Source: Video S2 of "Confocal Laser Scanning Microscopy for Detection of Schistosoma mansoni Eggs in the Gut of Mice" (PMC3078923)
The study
The authors test confocal laser scanning microscopy for viewing and classifying eggs of the parasitic worm Schistosoma mansoni directly in the gut of infected mice. Female NMRI mice were exposed to cercariae (the infective larvae) and killed 20 weeks later.

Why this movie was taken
It is a close view of one egg lying in the colon mucosa. The colon was removed, cut open, flushed with saline and imaged at room temperature, resting on a gauze cushion and foam pad to limit unintended motion. Imaging used "image modality 1": a Heidelberg Retina Tomograph II with Rostock Cornea Module, 63× water-immersion objective, 670 nm laser. The single greyscale panel shows light returned from the tissue; no stain or fluorescent marker is described. According to the caption, the bright outline is the eggshell and the dark body inside is the miracidium (larva). The field is about 400 × 400 µm (roughly 1 µm per pixel). The device records 30 frames per second, but the movie's frame interval is not stated; no clock or scale bar is visible.

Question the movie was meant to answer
What can be seen of the egg and its contents over time, and does anything change?

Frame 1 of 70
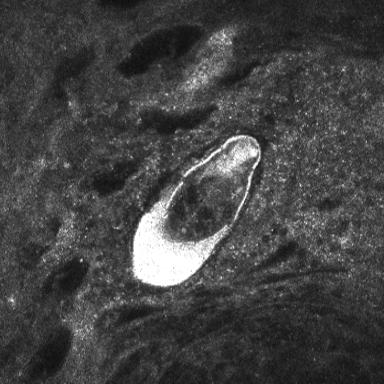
A Schistosoma mansoni egg lies embedded in the mouse colon mucosa, its shell enclosing the miracidium, the ciliated larva that would hatch in fresh water. In this infection, female worms lay eggs in the mesenteric venules, and the eggs must cross the gut wall to leave in faeces. Many stay trapped; the larva matures over about six days, after which antigens secreted through the shell provoke granulomas (PMC7815046). With no stain, contrast comes from reflected light, so the movie asks whether the egg's structure, and any larval movement such as muscle contraction or flickering flame cells, can show its stage and viability.

Here the outline is a thin, largely continuous reflective line with no obvious rupture, consistent with an unhatched egg. It surrounds a darker, mottled body, the miracidium, with more strongly scattering material toward the narrow end. The saturated mass at the broad end is most likely reflective material in the space around the larva; in S. japonicum that space holds a granular, carbohydrate-rich matrix with vacuoles (PMC2575399). The characteristic lateral spine is not evident in this section. Granular host tissue surrounds the egg, with dark elongated spaces that may be vessels or crypts and curved strands, possibly collagen, nearby. One frame cannot show whether the larva is alive.

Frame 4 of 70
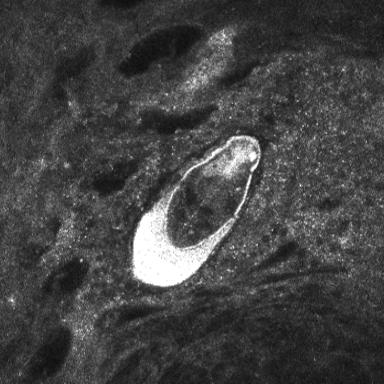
The larva is probably alive and swinging its rear end inside its shell. Over these frames the rear of the dark body pushes up to 6 µm farther into the broad end on the mucosa-facing side while drawing back about 4 µm on the side facing the large dark spaces, and a small, strongly reflective granule near the narrow pole moves about 4 µm rearward while the scattering material around it rearranges. The surrounding mucosa and the egg's outer outline stay almost fixed, which argues against tissue drift or a large focus change, though a slight tilt of the egg could contribute. Muscle contraction under the miracidium's surface is the likeliest driver, but three steps cannot separate it from passive fluid movement.

A thin reflective edge now wraps the dark body within the bright broad end, so the larva has its own surface there, separate from the reflective material outside it. Parts of the bright side line also change their kinks and gaps, more than expected of a stiff shell, so that line may include the larval surface or an inner envelope.

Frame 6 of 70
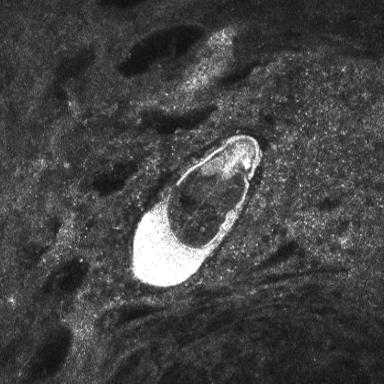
The miracidium is now shortening and bending, which strengthens the case that it is alive and contracting. Its rear tip withdraws about 6 µm from the broad end while the bright granule retreats roughly 10 µm from the narrow pole, so the two ends draw together. Its flank facing the open mucosa pulls in: first a narrow reflective gap creeps forward along that side, then the larval edge turns crooked and indented, with a notch nearer the narrow pole. Meanwhile the rear end swings toward that same flank and the trunk bulges against the other. Uneven shortening of muscle under the larval surface, mainly longitudinal, would produce this mix of bending and retraction; a rigid egg tilting through focus would not easily wrinkle one side while the outer outline and mucosa hold still.

The bright material fills the space the larva vacates, so it probably is fluid or a soft suspension around the larva. A second contour inside the shell at the narrow pole also supports a separate larval surface or inner envelope there, previously pressed against the shell.

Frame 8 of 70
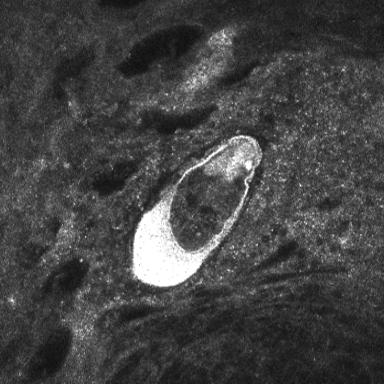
The miracidium now re-extends its rear, partly undoing the shortening but keeping the bend. The rounded rear pushes 4–5 µm back into the broad end, mostly on the mucosa-facing side, so the tip lies as far toward that flank as before. Along the mid-trunk the crooked mucosa-facing edge smooths out and moves back toward the shell. The opposite flank draws inward by several micrometres, and a wedge of reflective material advances between it and the shell. The trunk looks slightly narrower as it lengthens, as expected if circular muscle squeezes a body of nearly constant volume, although one optical section cannot prove this.

Small spots inside the larva shift by different amounts, so its tissues are deforming rather than being carried as a rigid block. The bright granule barely moves, so most of the motion is now in the trunk and rear. The notch near the narrow pole sharpens into a small hook, and the opposite line gains a kink; both suggest a flexible larval surface or inner envelope folding within a still shell. The second contour at that pole is less distinct, perhaps pressed back against the shell or out of focus.

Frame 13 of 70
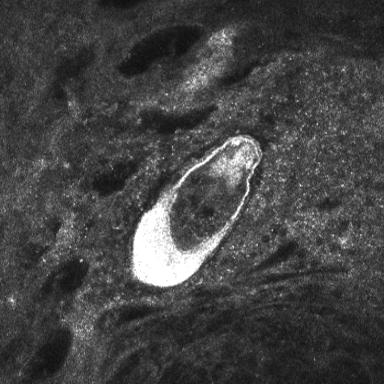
The miracidium keeps contracting, but the deformation has moved along its body. Its middle fills out against the shell on the mucosa-facing flank, where the reflective gap closes from the narrow-pole side backward, while its rear tapers and pulls away from that flank. The surrounding material occupies the widened space there. A region of relaxation ahead of a tightening rear would produce this, probably through locally controlled circular muscle, though rolling of the larva inside the shell could contribute.

At the narrow pole, the hook relaxes into a shallow bend. The bright granule dims almost in place rather than travelling away, as a reflective patch appears at the tip and the inner contour becomes distinct again. The granule is therefore probably slipping partly out of the thin optical section as that end twists or shifts in depth; it need not be dispersing. The still mucosa and outer shell place this motion within the egg, further supporting a living larva. The dark internal spots also change, but their cell types cannot be identified here.

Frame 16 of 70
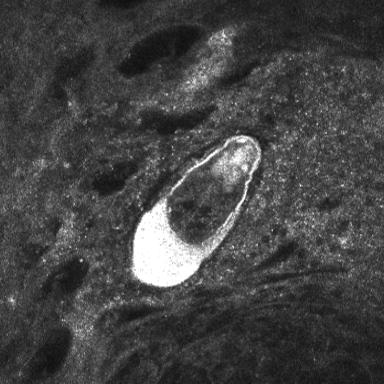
The miracidium is now shortening and rounding up, probably because longitudinal muscle in its body wall is contracting. Its tapered rear blunts and swings back toward the mucosa-facing flank as it withdraws from the broad end, 2–3 µm with each step and about 8 µm in total along the egg. The trunk bulges against the opposite flank and drives the reflective wedge there back toward the broad end. Shortening with widening is what a body of nearly constant volume should do, though rolling within the thin optical section could add to it.

Fine crinkles appear along both side lines, as expected if a flexible surface buckles when the larva shortens; they again suggest that these lines include larval surface or inner envelope. The bright granule near the narrow pole dims further, then brightens a few micrometres farther back, which fits one body moving through focus rather than dispersing. The surrounding mucosa holds still, so the movement remains the larva's own.

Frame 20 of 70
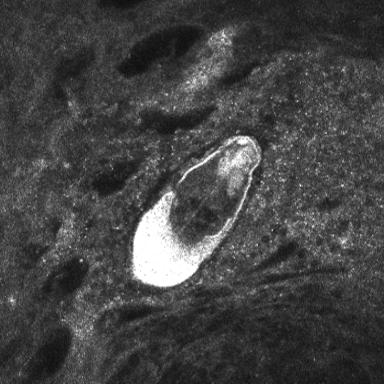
The miracidium has stopped drawing back and is narrowing its rear half by 4–5 µm, most likely as circular muscle tightens there. On the flank nearest the large dark tissue spaces, its edge moves inward and the reflective material creeps about 10 µm toward the narrow pole, starting as a small knob and growing with each step. On the opposite flank, the rear edge folds in during the last two steps, leaving a sharp bend with reflective material outside it. The rear tip advances only 2–3 µm, so this looks like local squeezing, though the larva may also be rolling or lengthening out of the optical section.

On the first flank, the rear end of the bright line dims as the reflective material advances beside it, and the outer border of that material keeps the egg's outline. This suggests that much of the line is larval surface or inner envelope, with the shell outside it. Scattering material at the narrow end extends a few micrometres rearward, so internal tissue shifts too. The bright granule fades over about three steps almost in place, which fits movement out of focus.

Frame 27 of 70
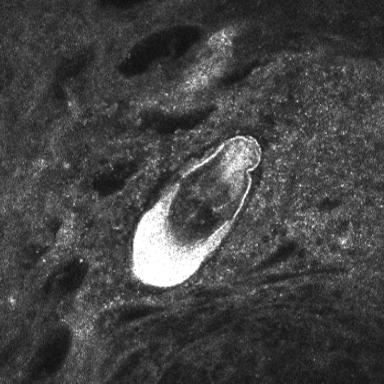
The miracidium now pinches in behind its narrow, probably anterior end, most likely through local circular-muscle contraction. A small dent on the mucosa-facing flank deepens over successive steps into a notch about 5 µm deep, setting the tip off as a rounded knob. The strongly scattering tissue behind it loses its two-lobed outline, so internal tissue is deforming as well; gland cells are plausible, but not identifiable here.

The larva's rear settles into a smoother taper, its sharp fold relaxing while its tip barely advances. Reflective material reaches roughly 10 µm farther forward on the flank facing the large dark spaces, consistent with displaced fluid, though rolling could contribute. The notch itself stays dark, so this material probably does not fill the whole space around the larva. A small round dark body appears briefly within it, perhaps a vesicle or particle passing through focus. The mucosa stays still, so the larva remains active but unhatched.

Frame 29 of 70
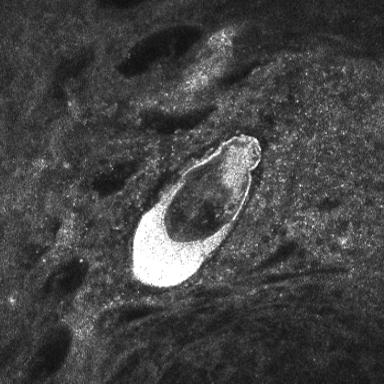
The miracidium is swinging its rear half toward the flank facing the large dark spaces, probably through uneven shortening of muscle in its body wall. The blurred taper becomes a sharp, rounded end over two steps: the rear edge moves 3–4 µm outward on that flank, where the reflective layer thins, and draws in about 3 µm on the mucosa-facing side. The rear half gains only 2–3 µm in width and the tip hardly shifts, so swinging outweighs any relaxation and refilling. Because the larval edge also changes from diffuse to sharp, some rolling into a steeper cross-section probably contributes.

The strongly scattering tissue behind the narrow tip extends about 5 µm rearward, as if internal contents are pushed or drawn back. The notch persists but opens slightly, while the tip flattens and the line on the opposite shoulder crinkles, which fits a flexible surface buckling as that end tightens. A small ring-like body, roughly 8 µm across, appears within the larva near the rear on the mucosa-facing flank. It could be a cell or vesicle entering focus; nothing here identifies it as a flame cell.

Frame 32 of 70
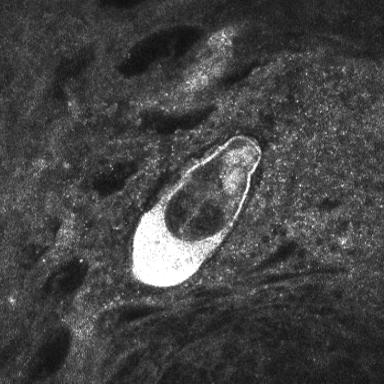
The miracidium is shortening from the rear while its narrow, probably anterior, end refills. Its rear edge first reaches 2–3 µm deeper into the broad end, then withdraws about 6 µm. The tip stays squared off or pointed and notched until the last step, when it swells into a smooth dome and the notch flattens to a shallow bend. Longitudinal muscle pulling the rear forward would raise internal pressure, and a neck whose circular muscle lets go would then balloon out, so the two changes may be linked. The strongly scattering tissue divides into two lobes again and sits about 10 µm below the tip, leaving a darker cap; it may be drawn back, or the section may now cut it differently.

A thin, straight reflective line about 40–50 µm long stands out between two dark rear compartments. It lies along the egg's long axis and was already faintly there in earlier frames, in the same place while the rear swung past it, so it more likely belongs to the shell or its lining than to the larva. A dark round body about 9 µm wide appears for one step in the surrounding reflective material, which fits particles or vacuoles suspended in fluid.

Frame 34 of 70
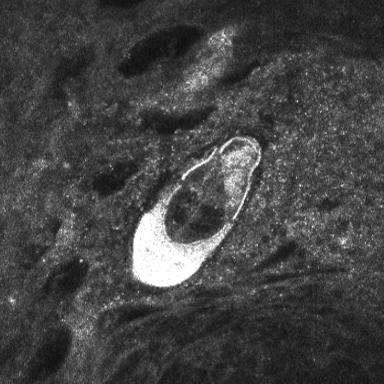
The miracidium is tightening its neck again, this time on the flank facing the large dark spaces, while its rear pushes back about 4 µm into the broad end. Local muscle shortening behind the narrow end would squeeze contents rearward and could produce both. A small kink at the neck becomes a break over two steps, with the tip's edge stepping a few micrometres inward, while the old notch on the mucosa-facing flank smooths out. The rear rim also sharpens, so rolling may contribute.

The bright line also parts near mid-body, at roughly the same level on both flanks. The miracidium carries four tiers of ciliated plates (PMC11349301), separated by narrow ridges, so paired breaks at one level could be a border between tiers, opening or tilting as the surface flexes. Segments turned away from the beam would look similar, and no cilia are resolved. The still outer outline argues against shell rupture.

Inside, granular scattering appears between the dark compartments, consistent with tissue shifting through the section. The straight line there becomes harder to see against it but does not move, as expected if it belongs to the egg's covering.

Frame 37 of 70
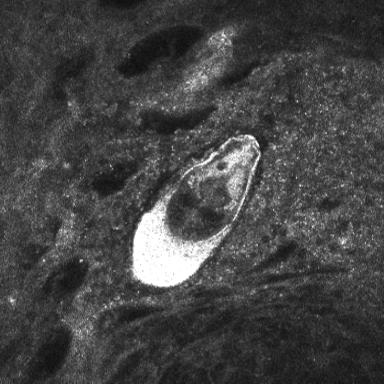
The miracidium is narrowing its front end while twisting or rearranging internally. The domed tip becomes angular and tapers, its shoulder facing the large dark spaces flattens, and a second contour separates at the tip, as expected if the larval surface pulls away from the shell there. Circular muscle is the likely driver.

Strongly scattering tissue, earlier mostly on the mucosa-facing side, now arches across to the opposite flank around a darker rounded region roughly 30 µm wide. In miracidia, gland cells lie anteriorly with a neural mass behind them, so this could be that arrangement coming into view, but reflectance cannot identify it. The small dark spot that sharpens within the arch, about 10 µm wide, might be a vacuole, a nucleus or a duct in cross-section. The rear reaches 2–3 µm farther back at first, then withdraws 5–6 µm as its edge blurs, so longitudinal shortening and partial rolling both fit.

The neck break closes into a kinked, continuous line, so it was a reversible fold or tilt rather than damage; plate borders remain possible.

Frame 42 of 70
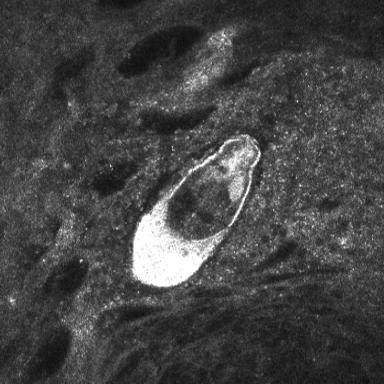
The miracidium is pinching its neck from both sides, setting the narrow tip off as a rounded knob, most likely through circular muscle behind the front end. Opposing indentations appear within one step: the mucosa-facing one stays, while the one facing the large dark spaces soon smooths into a shallow shoulder. Release is therefore uneven around the body, which fits local control better than a uniform squeeze. The rear hardly moves.

The arch of scattering tissue separates as the neck tightens. An oval body, roughly 15 by 30 µm, gains a distinct edge beside the mucosa-facing flank, apart from the bright tissue in the tip. *S. mansoni* miracidia have an apical gland flanked by two lateral glands, so these could be lateral and apical gland, though a single section shows no ducts. The small dark spot shifts slightly rearward and blurs, so it is carried with the tissue.

Behind the larva, a ring-like body about 10 µm wide sharpens and fades almost in place, suggesting a vesicle or cell crossing focus in the surrounding fluid.

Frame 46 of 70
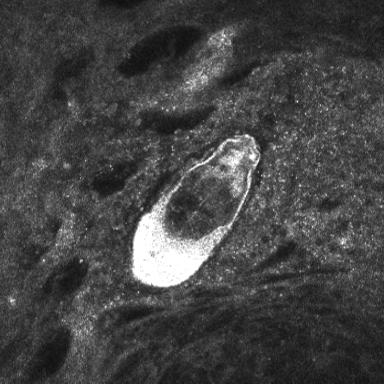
The miracidium is loosening its front end and pulling in one rear corner, probably as muscle activity shifts between regions, with some rolling. The notch facing the large dark spaces deepens once more, then opens into a sloping shoulder, while the mucosa-facing notch becomes shallower. Behind, the mucosa-facing rear edge flattens and folds inward by about 5 µm, and reflective material fills the vacated corner. The rear tip barely moves, so this is local reshaping.

At the tip, a bright granule emerges over several steps and brightens almost in place, probably the earlier one returning to focus. A second contour beside it suggests the larval surface has drawn away from the shell there.

The possible lateral gland shrinks in section and loses its sharp edge; tilting out of focus explains this as well as deformation, and gives no evidence of secretion. The fine straight line crossing the dark rear compartments keeps its place while the rear reshapes around it, so it probably lies in the egg's covering rather than in the larva.

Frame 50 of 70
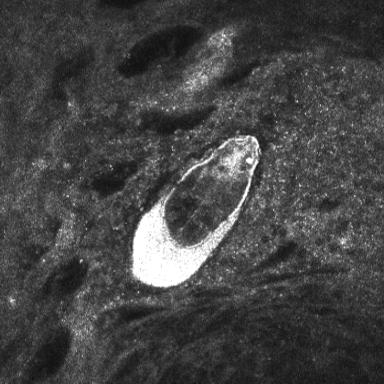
The miracidium is swinging its rear end toward the mucosa-facing flank, probably as longitudinal muscle tightens along that side. It first smooths the folded rear corner there while the rear tip creeps back only 2–3 µm. In the last step, the rear pushes 4–5 µm further into the broad end on the mucosa-facing side and draws in about 3 µm on the other, and reflective material runs forward along the mucosa-facing flank. The rear half keeps its width, so this is a swing more than a squeeze. The rear edge also sharpens into a thin bright rim, so some rolling into a steeper cross-section probably contributes.

The front end follows: the bright granule brightens and shifts about 5 µm rearward, while a second contour parts from the tip's outer line. This suggests the larval apex is drawing back from the shell, so the body is partly sliding as well as bending. The scattering arm along the mucosa-facing flank, which included the possible lateral gland, fades into a central patch; a change of section remains as likely as retraction. The straight line along the egg's axis stays where it was as the rear swings, again placing it outside the larva.

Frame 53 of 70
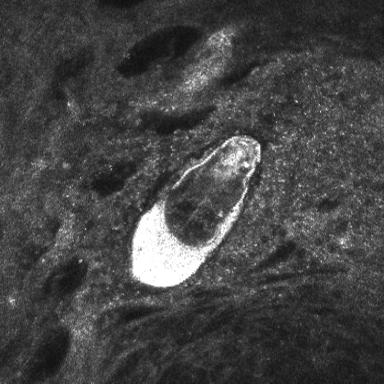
The miracidium is bending and shortening, probably because longitudinal muscle contracts along its mucosa-facing flank. That flank turns concave: a faint kink behind the narrow tip deepens into a notch step by step, then in the last step the middle of the flank draws inward, the rear end swings roughly 5 µm toward the same side and the rear tip withdraws about 4 µm. Reflective material creeps 10–15 µm forward into the space this opens beside the trunk, as fluid displaced from the rear would. Rolling could contribute, since the rear rim blurs before partly sharpening again.

The apex also retracts. The bright granule holds still until the last step, then shifts about 6 µm rearward and looks smaller, while the outer tip becomes a smooth dome with a separate arched contour inside it. The scattering tissue breaks into small lumps, so its internal arrangement or plane of section has changed. The axial line stays straight and in place while the larva bends across it, as a feature of the shell or its lining would. A small bright spot beside the rear flank remains unidentified.

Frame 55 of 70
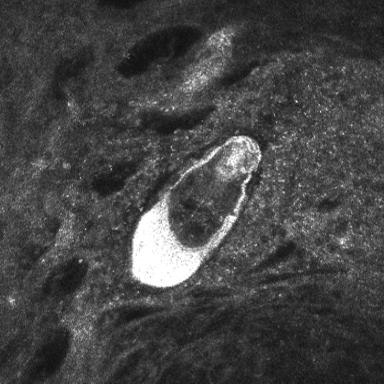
The miracidium is tightening its neck on the mucosa-facing flank and buckling its surface further back, probably through local shortening of muscle in the body wall. The shallow notch there sharpens into a hook in one step. It then opens into a break beside the domed tip, with the crinkled flank behind it drawn about 4–5 µm inward. Further back, the tapering wedge of reflective material ends in a blunt step, as if the larval surface has folded or pressed outward just ahead of it. Both abrupt steps could be ciliated-plate borders, but neither is resolved well enough to say.

The rear edge on the opposite flank shifts a few micrometres inward and reflective material thickens along that side, while the rear tip barely advances, so the bend continues with little lengthening. The scattering tissue gathers into one rounded patch and short parallel contours appear inside the tip, suggesting a wrinkled apex. The granule is carried about 7 µm rearward to the hooked line and dims, which fits the apex drawing back further, with some twisting through the section.

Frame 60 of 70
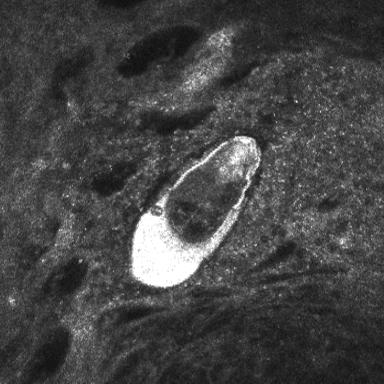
The miracidium is easing its bend and drawing its rear end back slightly, probably as muscle along the mucosa-facing flank relaxes while longitudinal muscle elsewhere shortens the trunk. That flank loses its crinkles and the reflective wedge beside it tapers again, so the blunt step was a temporary fold. The rear tip withdraws only 2–3 µm and its edge also blurs, so rolling or tilting could explain much of this. At the neck, the hook smooths, briefly becomes a notch, then opens, consistent with renewed local contraction and release.

On the flank facing the large dark spaces, reflective material moves forward as a gap opens between larva and shell. There, a ring-like body about 10 µm wide sharpens over several steps and stays almost in place. It lies outside the larva, so a vacuole, a leftover cell or part of the cellular inner envelope is more plausible than a larval flame cell; vacuoles are a main component of this space in S. japonicum eggs (PMC2575399). The axial line keeps its position between the dark rear compartments as the bend eases.

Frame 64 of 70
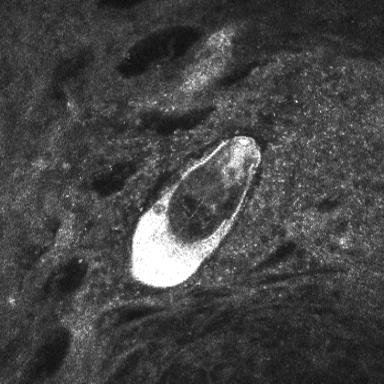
The miracidium is letting its trunk fill back toward the mucosa-facing flank, probably as muscle that bent that side relaxes and the body wall refills. That flank fills out over successive steps, and the reflective wedge beside it retreats roughly 15 µm toward the broad end. On the opposite flank, reflective material creeps forward, as expected if fluid moves to the side the larva leaves. The rear tip barely moves, so this is sideways reshaping more than lengthening; the rear edge briefly sharpens into a thin rim, so rolling probably contributes.

At the front, the kinked neck smooths, and in the last step a hook forms closer to the apex as a bright granule reappears there, consistent with the contraction moving forward and the tip twisting through focus. Scattering tissue narrows toward the mucosa-facing side. The axial line varies in visible length, up to about 40 µm, with the tissue behind it but does not shift with the trunk, as expected of a feature in the egg's covering. The ring-like body outside the larva blurs almost in place, so it is not carried with the trunk.

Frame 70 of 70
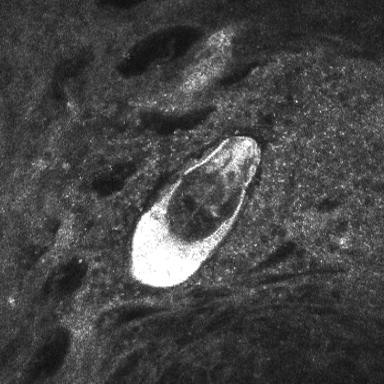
The miracidium is rearranging its front end while its rear stays almost still, probably through renewed neck contraction combined with twisting. Strongly scattering tissue, first confined to the mucosa-facing side, spreads about 20 µm across to the opposite flank and resolves into streaks converging on the apex. Gland cells and their ducts could look like this, but a rotated section through other tissue is equally possible. The hook near the apex smooths, and a pinch then sharpens roughly 25–30 µm further back on the same flank, so the constriction now lies nearer the trunk.

The stepped rear edge on that flank smooths, another reversible fold. The ring-like body outside the larva fades almost in place, most simply by leaving focus.

The larva is therefore still deforming at the end, within a shell outline that never opens, which supports a living, unhatched miracidium. Neither cilia nor flickering flame cells are resolved, and the unknown frame interval prevents any estimate of contraction rate.

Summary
The colon mucosa holds an unhatched *S. mansoni* egg whose shell encloses a living larva. The larva, surrounded by reflective material, pushes against a nearly fixed outline. Body-wall muscle most likely drives it: circular muscle squeezes and lengthens the body, longitudinal muscle shortens or bends it, and the surrounding material fills the space it leaves. Muscle itself is not seen, and rolling within the thin optical section contributes.

Times are frame numbers because the interval is unknown. The larva's rear swung toward the mucosa-facing flank in frames 1–4; both ends then drew together by 6, and the rear re-extended by 8. The rear withdrew about 8 µm in 13–16, narrowed by 20 and swung toward the other flank by 29. It extended and withdrew again by 3–6 µm between 29 and 37. The neck pinched by 27, then tightened and loosened repeatedly from 34 to 46. The rear swung back toward the mucosa-facing flank by 50, the larva bent and shortened by 53–55, and the bend had eased by 64. By 70 its front was still changing while the rear was nearly still. The mucosa shifted by about 1 µm at most.

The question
This movie answers the question partly. It clearly shows an egg with an intact-looking outline in this section, a separate larval surface or inner envelope, a mottled body with scattering tissue toward the narrow end, and reflective material behind it. It also clearly shows change: swinging (frames 4, 29, 50), shortening (6, 16, 32, 53), neck constriction (27, 34, 42), and bending with surface buckling (53–55). Local, reversible deformation inside still tissue strongly supports viability and a well-developed, mobile larva. The movie does not identify glands, nerves or germinal cells, resolve cilia or flame cells, or show hatching. Without a frame interval it gives no contraction rate, and a single plane cannot fully separate contraction from rolling; miracidia are known to rotate inside *S. mansoni* eggs in water (PMC4931419).

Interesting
First, the larva fills only about the narrower two-thirds of the egg in this section, and the mobile material behind it reflects very strongly and holds small round bodies. In *S. japonicum* the space around the larva contains a granular, carbohydrate-rich matrix, vacuoles and lipoid bodies (PMC2575399), so a similar suspension is plausible. I am fairly confident that it flows or deforms, but unsure of its composition. Raman imaging, electron microscopy and particle tracking could test this.

Second, the neck pinches and releases repeatedly, often on one flank first (frames 27, 34, 42, 55, 70). This suggests locally controlled muscle, perhaps a movement later used in hatching or penetration; *S. japonicum* larvae twitch irregularly before hatching (PMC2575399). Confidence is moderate for local control and low for function. Timed volumetric imaging, phalloidin staining and drugs altering muscle activity would help.

Third, a thin straight line runs along the egg's long axis, standing out most over the dark rear compartments (frames 31–33). It looks like part of the larva, but it stays within about 1 µm of one place throughout while the larva's rear swings by up to 9 µm across it. It therefore most likely belongs to the shell or its lining, such as a crease or a reflection from the shell's crest outside the focal plane. I am confident that it does not move with the larva, but its identity is open. Z-stacks and imaging of empty shells could distinguish these.

